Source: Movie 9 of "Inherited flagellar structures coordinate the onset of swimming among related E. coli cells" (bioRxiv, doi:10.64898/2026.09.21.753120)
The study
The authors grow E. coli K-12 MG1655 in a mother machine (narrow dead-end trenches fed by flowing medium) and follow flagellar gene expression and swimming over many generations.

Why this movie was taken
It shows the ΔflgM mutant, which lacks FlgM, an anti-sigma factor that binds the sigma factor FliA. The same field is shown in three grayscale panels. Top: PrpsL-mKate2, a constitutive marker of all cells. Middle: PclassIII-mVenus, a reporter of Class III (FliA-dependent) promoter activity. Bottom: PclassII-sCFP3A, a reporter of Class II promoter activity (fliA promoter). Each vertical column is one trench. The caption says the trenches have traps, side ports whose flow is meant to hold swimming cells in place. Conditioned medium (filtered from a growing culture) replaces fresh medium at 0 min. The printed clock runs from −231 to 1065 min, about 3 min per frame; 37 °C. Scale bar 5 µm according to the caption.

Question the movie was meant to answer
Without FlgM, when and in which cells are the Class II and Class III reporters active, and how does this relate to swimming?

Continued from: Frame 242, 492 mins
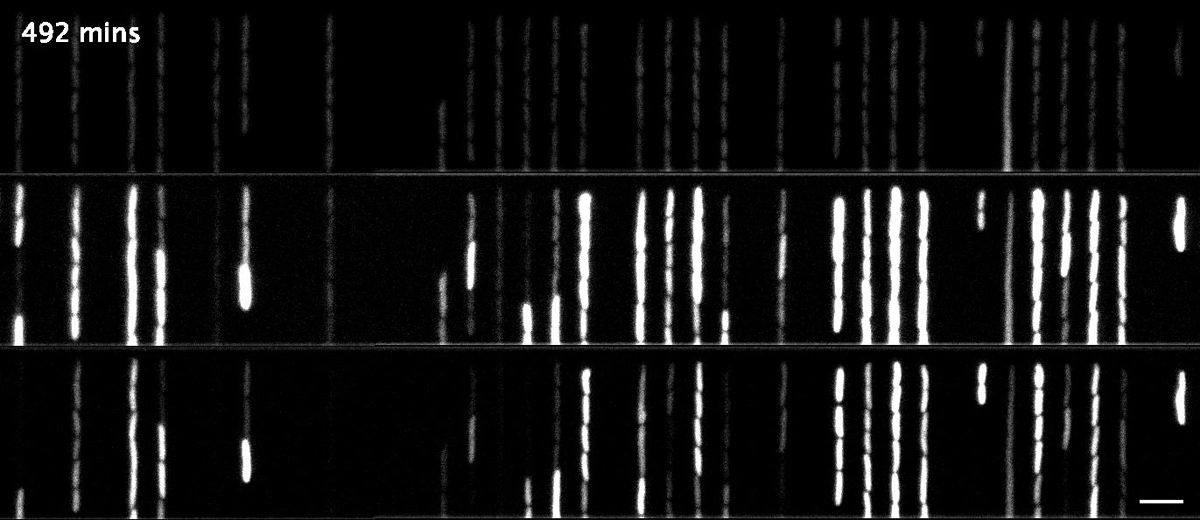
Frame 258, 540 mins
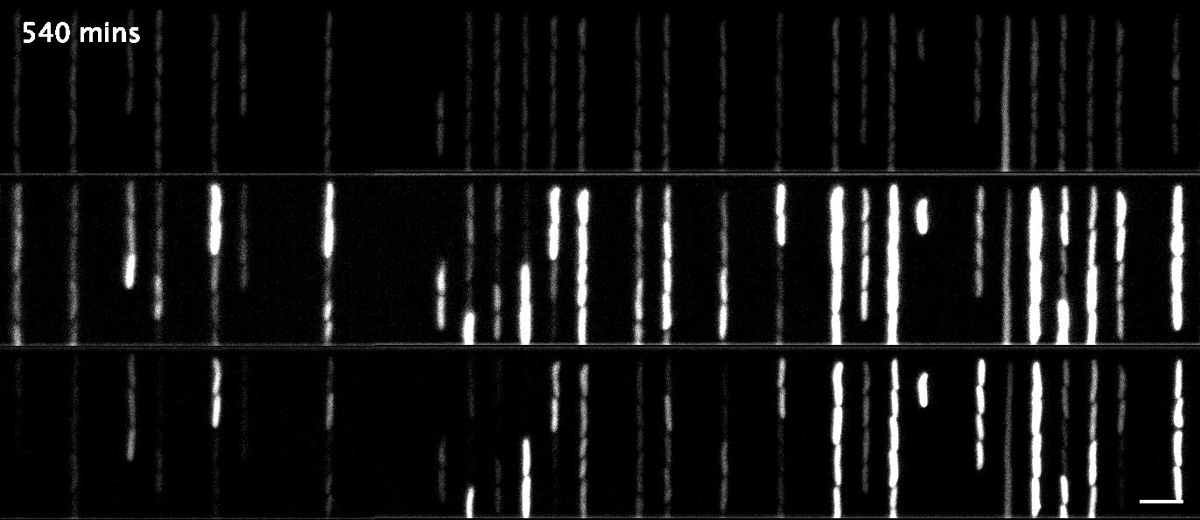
Class II and Class III activity come apart in both directions this time. One short closed-end lineage grows about threefold from 480 min and keeps intense sCFP3A, yet its mVenus stays modest, only about a third of the level seen elsewhere at similar sCFP3A. That mVenus falls by only about a third during threefold growth, so Class III protein is still being made, but weakly. Strong fliA promoter activity is therefore not always matched by Class III output, even without FlgM. FliA translation or turnover, or a reporter fault, could explain this. In another file sCFP3A dims first while mVenus stays bright, probably because stable or saturated mVenus outlasts the Class II pulse.

New pulses follow the usual order: several closed-end lineages gain mVenus by 507–525 min, then sCFP3A by 540 min.

Strong expressers keep leaving. One packed file bright for both reporters disappears between 507 and 516 min. Another shrinks to its innermost cell by 510 min; that cell divides, loses a daughter by 540 min and sits about 1 µm off the closed end. Nothing behind it could push it, which favours motility, though flow remains possible. Growth moves other bright cells out, leaving dim relatives.

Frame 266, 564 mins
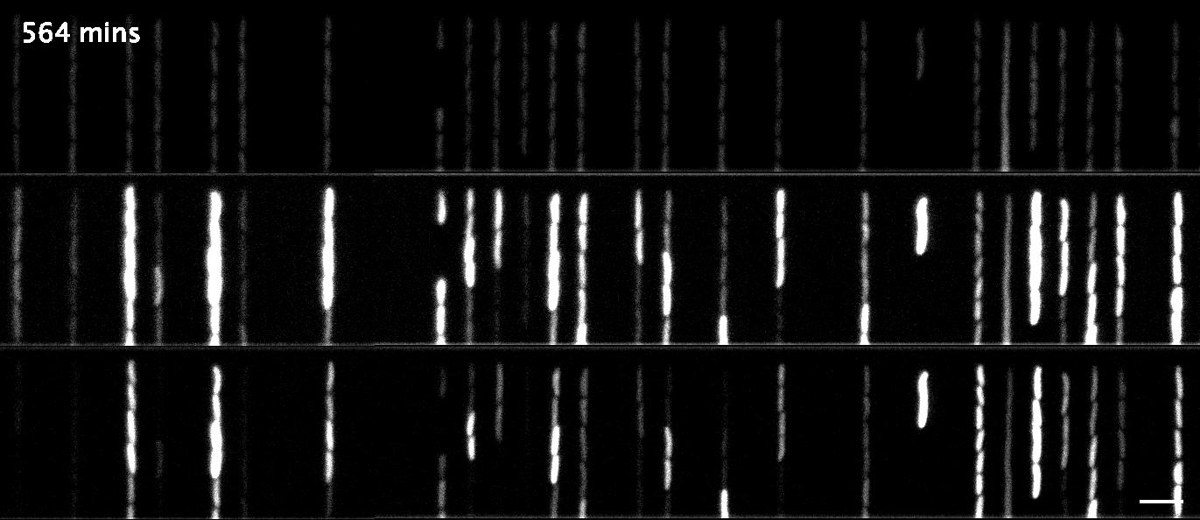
Flagellar-gene expressers now give one of the clearest signs of active movement. In a file that had left its closed end empty, the innermost cell separates between 555 and 558 min and moves inward in two steps of almost 4 µm, reaching the closed end at 561 min. Growth or outward flushing would not do that within 6 min, though fluctuating flow could; its relatives nearer the outlet do not move with it, which argues against flow. This cell is bright for Class III but weak for Class II, so motility probably does not need strong Class II output at that moment.

Packed expressers also empty: one drops to its innermost cell by 543 min and is empty by 552 min; another falls to an inner pair by 549 min, gone by 561 min. Elsewhere, bright outer cells leave within 9 min while dim relatives stay. The isolated cell from the last note grows about 1.7-fold undivided but stays near the closed end, weakening its earlier shift as motility evidence.

The lineage with strong sCFP3A but modest mVenus fills its trench and stays packed, as poor Class III output might predict. Another file builds both reporters within 24 min.

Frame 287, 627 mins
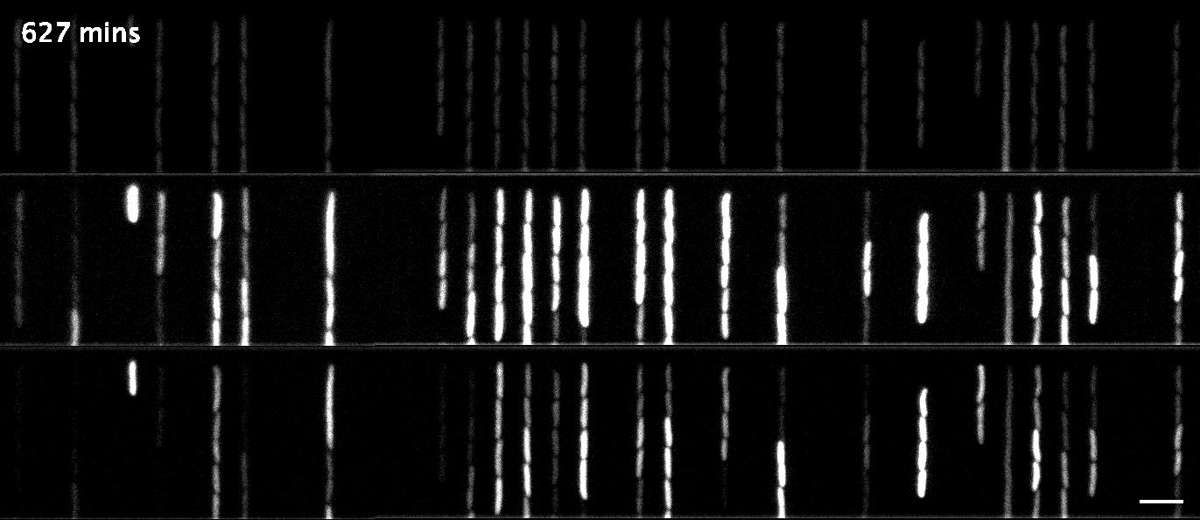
Flagellar pulses now restart faster than departing cells deplete the expressing population. One file near background at 564 min has intense mVenus by 585–597 min, before strong sCFP3A spreads through it by 627 min. In another, growth pushes a bright outer pair out while dim relatives at the closed end start a new pulse. A mid-file pair gains clear mVenus with little sCFP3A, again consistent with unrestrained FliA.

Strong expressers keep leaving: a long-packed file drops to its innermost cells between 597 and 606 min, and another empties between 585 and 606 min. One remnant grows about 2.5-fold in 42 min, then shifts off the closed end by 627 min with nothing behind it; motility or flow could move it.

The strong-sCFP3A, modest-mVenus lineage also loses its outer cells between 615 and 627 min, so its earlier packing is weak evidence that poor Class III output prevents departure.

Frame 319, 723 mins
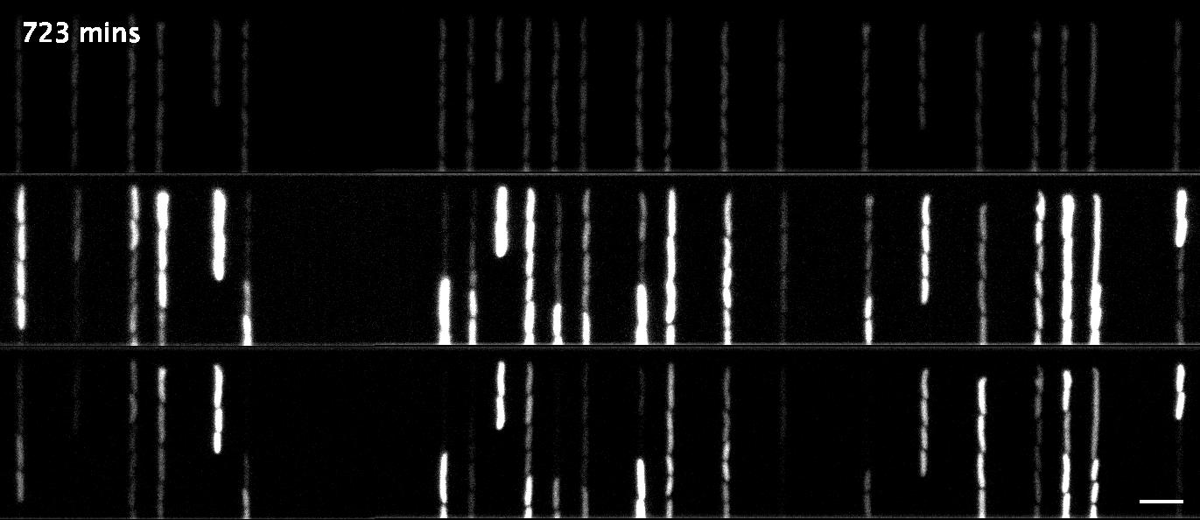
Strongly expressing cells now give the clearest reversal of position so far. One lineage bright for both reporters leaves the closed end between 624 and 630 min and waits near the outlet until 654 min with the closed end empty. At 657 min the two cells have parted: one is at the closed end, 9–10 µm inward, while its sister remains at the outlet and is gone by 660 min. Growth cannot do that, and flow should not carry sisters opposite ways, so swimming is very likely, though an incoming cell is possible. The inner cell then founds a new file.

Another packed expresser vanishes completely by 639 min, and its trench stays empty. Three more drop to their inner 7–10 µm of cells at 669, 711 and 714 min and begin to regrow. A long, undivided cell with weaker flagellar reporters also slides out between 639 and 645 min, so departure alone does not prove motility.

Pulses remain transient. One file's sCFP3A surges by 660 min and fades by 708 min. One closed-end lineage becomes bright for mVenus by 708 min and intense in both by 723 min; another gains intense mVenus with little sCFP3A, as unrestrained FliA predicts. The lineage with modest mVenus again shows strong sCFP3A, suggesting an inherited defect in Class III output or its reporter.

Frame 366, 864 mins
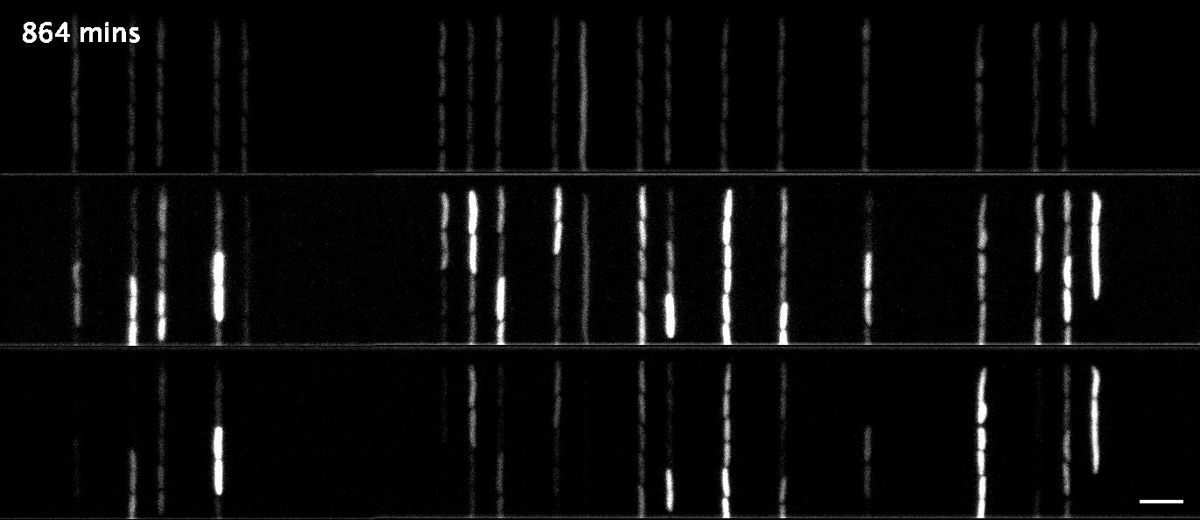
Losses of expressing lineages now outpace reloading: four trenches bright in Class III by 747 min are empty by 864 min. One empties at 759 min and another at 783 min. A third slides out as a file between 789 and 807 min, leaving the closed end empty behind it, and the fourth shrinks to an intense closed-end remnant at 816 min that is gone by 834 min. Growth cannot move a file with nothing behind it, which favours swimming, though flushing remains possible. Elsewhere, a packed expresser gaps at 786 min; its outer cells drift about 2 µm back inward by 798 min, against any outward flushing, before they leave by 804 min. The closed-end remnant then lengthens about 1.6-fold in 24 min.

Pulses stay transient: one file turns on by 747 min, is intense in both reporters by 771 min and dims by 840 min. Another closed-end pair gains mVenus with almost no sCFP3A, as unrestrained FliA predicts. The strong-sCFP3A lineage keeps modest mVenus throughout, supporting a heritable defect in Class III output or its reporter.

One weak expresser becomes an undivided filament, lengthening only about 1.5-fold in 69 min as PrpsL-mKate2 brightens. Slow growth probably reduces dilution, suggesting stress rather than flagellar activation.

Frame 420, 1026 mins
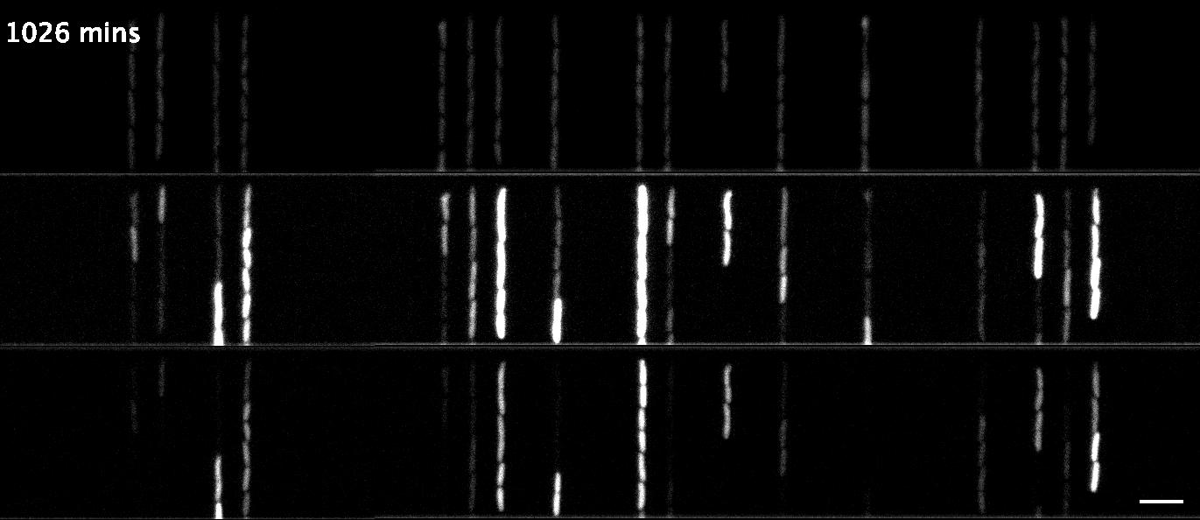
Flagellar pulses keep cycling within lineages, and two equally strong expressers end differently. Both turn on both reporters at the closed end between 891 and 945 min. One trench opens a gap at 966 min and is completely empty by 972 min; the other stays packed to 1026 min while its sCFP3A declines. Expression alone still does not predict departure; flagellar assembly or trench flow may decide it.

Another intense file gaps at 987 min, leaving about 8 µm of cells at the closed end and one near the outlet, which shifts about 2 µm inward by 990 min and is gone by 1005 min. The inner cells nearly refill the trench by 1026 min, doubling in roughly 38 min, so expressers still grow fast. A third intense file, packed until 1002 min, drops to its inner 6 µm by 1008 min.

One whole file shows intense mVenus with weak sCFP3A at 918–945 min, as unrestrained FliA predicts. In another, mVenus is intense by 999 min, before sCFP3A strengthens at 1026 min. The strong-sCFP3A, modest-mVenus lineage fades in both reporters after 891 min, so its Class II activity can also shut off.

The filament disappears by 918 min; given its weak reporters, flushing or lysis is as likely as swimming.

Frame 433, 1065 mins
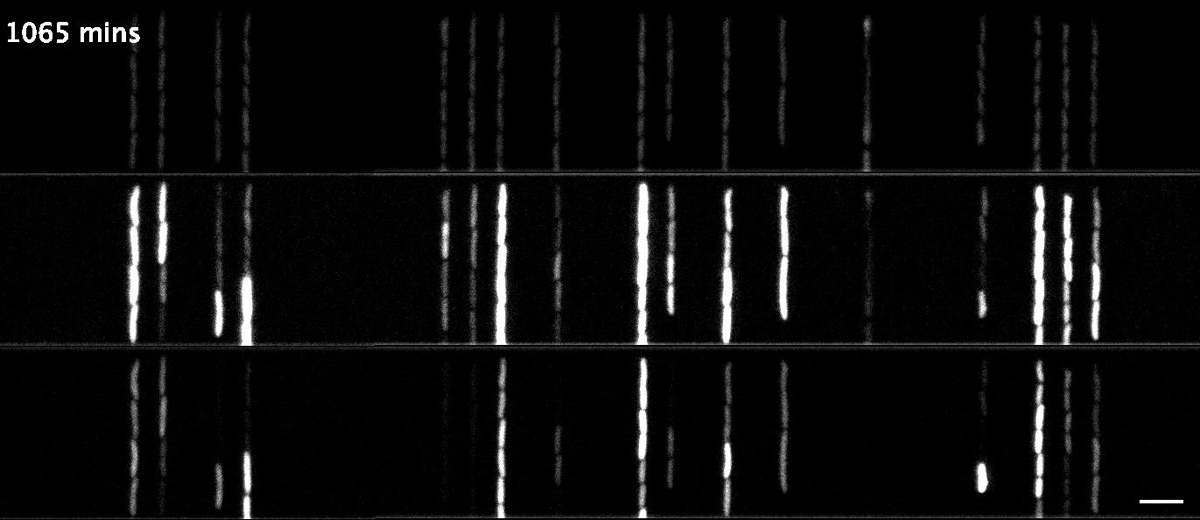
Growth, rather than escape, dominates this last interval: no occupied trench empties and no expressing file collapses abruptly. One short remnant intense for mVenus doubles its file length in 39 min and fills its trench. Elsewhere, bright outlet cells slide out as files lengthen behind them, with no sign of swimming.

New pulses replace them. One closed-end lineage rises from modest to intense mVenus along its whole file, with moderate sCFP3A. Another gains intense mVenus with weaker sCFP3A, and a mid-file cell brightens with almost none, as unrestrained FliA predicts.

The exception, probably the strong-sCFP3A, modest-mVenus lineage, restarts: one cell becomes intense for sCFP3A by 1047 min, while mVenus rises only modestly by 1065 min and inner relatives stay dim. Its Class III output or reporter thus seems weakened, not abolished.

Overall, ΔflgM cells still pulse, so FlgM is not needed for switching on and off. Class III often needs little Class II activity, and high expression permits but does not guarantee departure.

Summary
In *E. coli*, FlhDC drives Class II genes, including *fliA*, and FliA drives Class III genes. FlgM normally restrains FliA until the basal body is finished. Without FlgM, cells still pulsed. In fresh medium (−231 to 0 min), the files in two trenches were intense for both reporters and then faded as dilution after shutoff would predict; more lineages were Class III-positive with little Class II. After conditioned medium arrived, Class II pulses strengthened from about 75–90 min and expression spread widely by 162 min, while PrpsL-mKate2 stayed broadly even.

Abrupt losses of 5 µm or more of file within 3 min were rare before 100 min (about five, from dim files) but numbered about 74 afterwards. Survivors often regrew, doubling in roughly 30–40 min, and were lost again. One lineage moved back and forth almost frame by frame (297–345 min), and others returned inward (306, 555–561 and 654–657 min), which makes swimming very likely. Occupied trenches fell from 42 at −231 min to 39 at 231, 33 at 411, 25 at 627 and 17 at 1065 min, yet pulses continued to the end.

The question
The movie answers most of it. Without FlgM, both reporters pulse lineage by lineage in either medium, more often and more strongly in conditioned medium (compare −231 with 231 min). Nearly every strong Class II pulse in closed-end cells comes with Class III activity, and about a fifth of Class III pulses have almost no Class II signal. In a companion wild-type movie with the same reporters, only about 9 of 103 closed-end Class II pulses reach strong Class III, and no trench empties. That contrast fits FliA acting unrestrained, though exposure and timing differ between movies.

The link to swimming is strong for Class III: in about 66 of the 74 losses the departing cells were intense for mVenus, while only about 45% of all cell area was that bright. It is not absolute, since many bright files stay packed for hours and a few dimmer cells, including filaments, also leave. Flagellar assembly, not reported here, probably decides which expressers swim. At 3-min intervals, moves are seen as displaced positions rather than continuous paths.

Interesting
1. One lineage carries strong Class II but modest Class III activity across many generations (about 435–891 min, and again in Class II at 1047–1065 min). Its trench never empties, and its mVenus is only about a third of that in other cells with similar sCFP3A. A mutation or stable state may weaken FliA output or the reporter. I am sure of the mismatch, not of the cause. Recover and sequence these cells, and swap the reporters.

2. Class III signal usually rises before Class II signal (50 of 59 datable closed-end pulses, by about 12 min; for example 288–303 and 585–627 min), the reverse of cascade order. In the wild-type movie the same reporters usually rise in the normal order, so brightness alone is an unlikely cause. Traces of FliA may fire Class III first, then raise *fliA* transcription, since FliA can transcribe its own operon (PMC4183435). The order is clear, the cause uncertain. Swap fluorophores and mutate the FliA site at *fliA*.

3. An undivided filament, unusually bright for PrpsL-mKate2, occupies one trench from about 150 to 642 min (seen at 231, 411 and 627 min). It began intense for both flagellar reporters, then dimmed. Division has probably failed and growth slowed, though dying cells are possible. I am confident it persists, not why. Image FtsZ, a stress reporter and a viability dye.

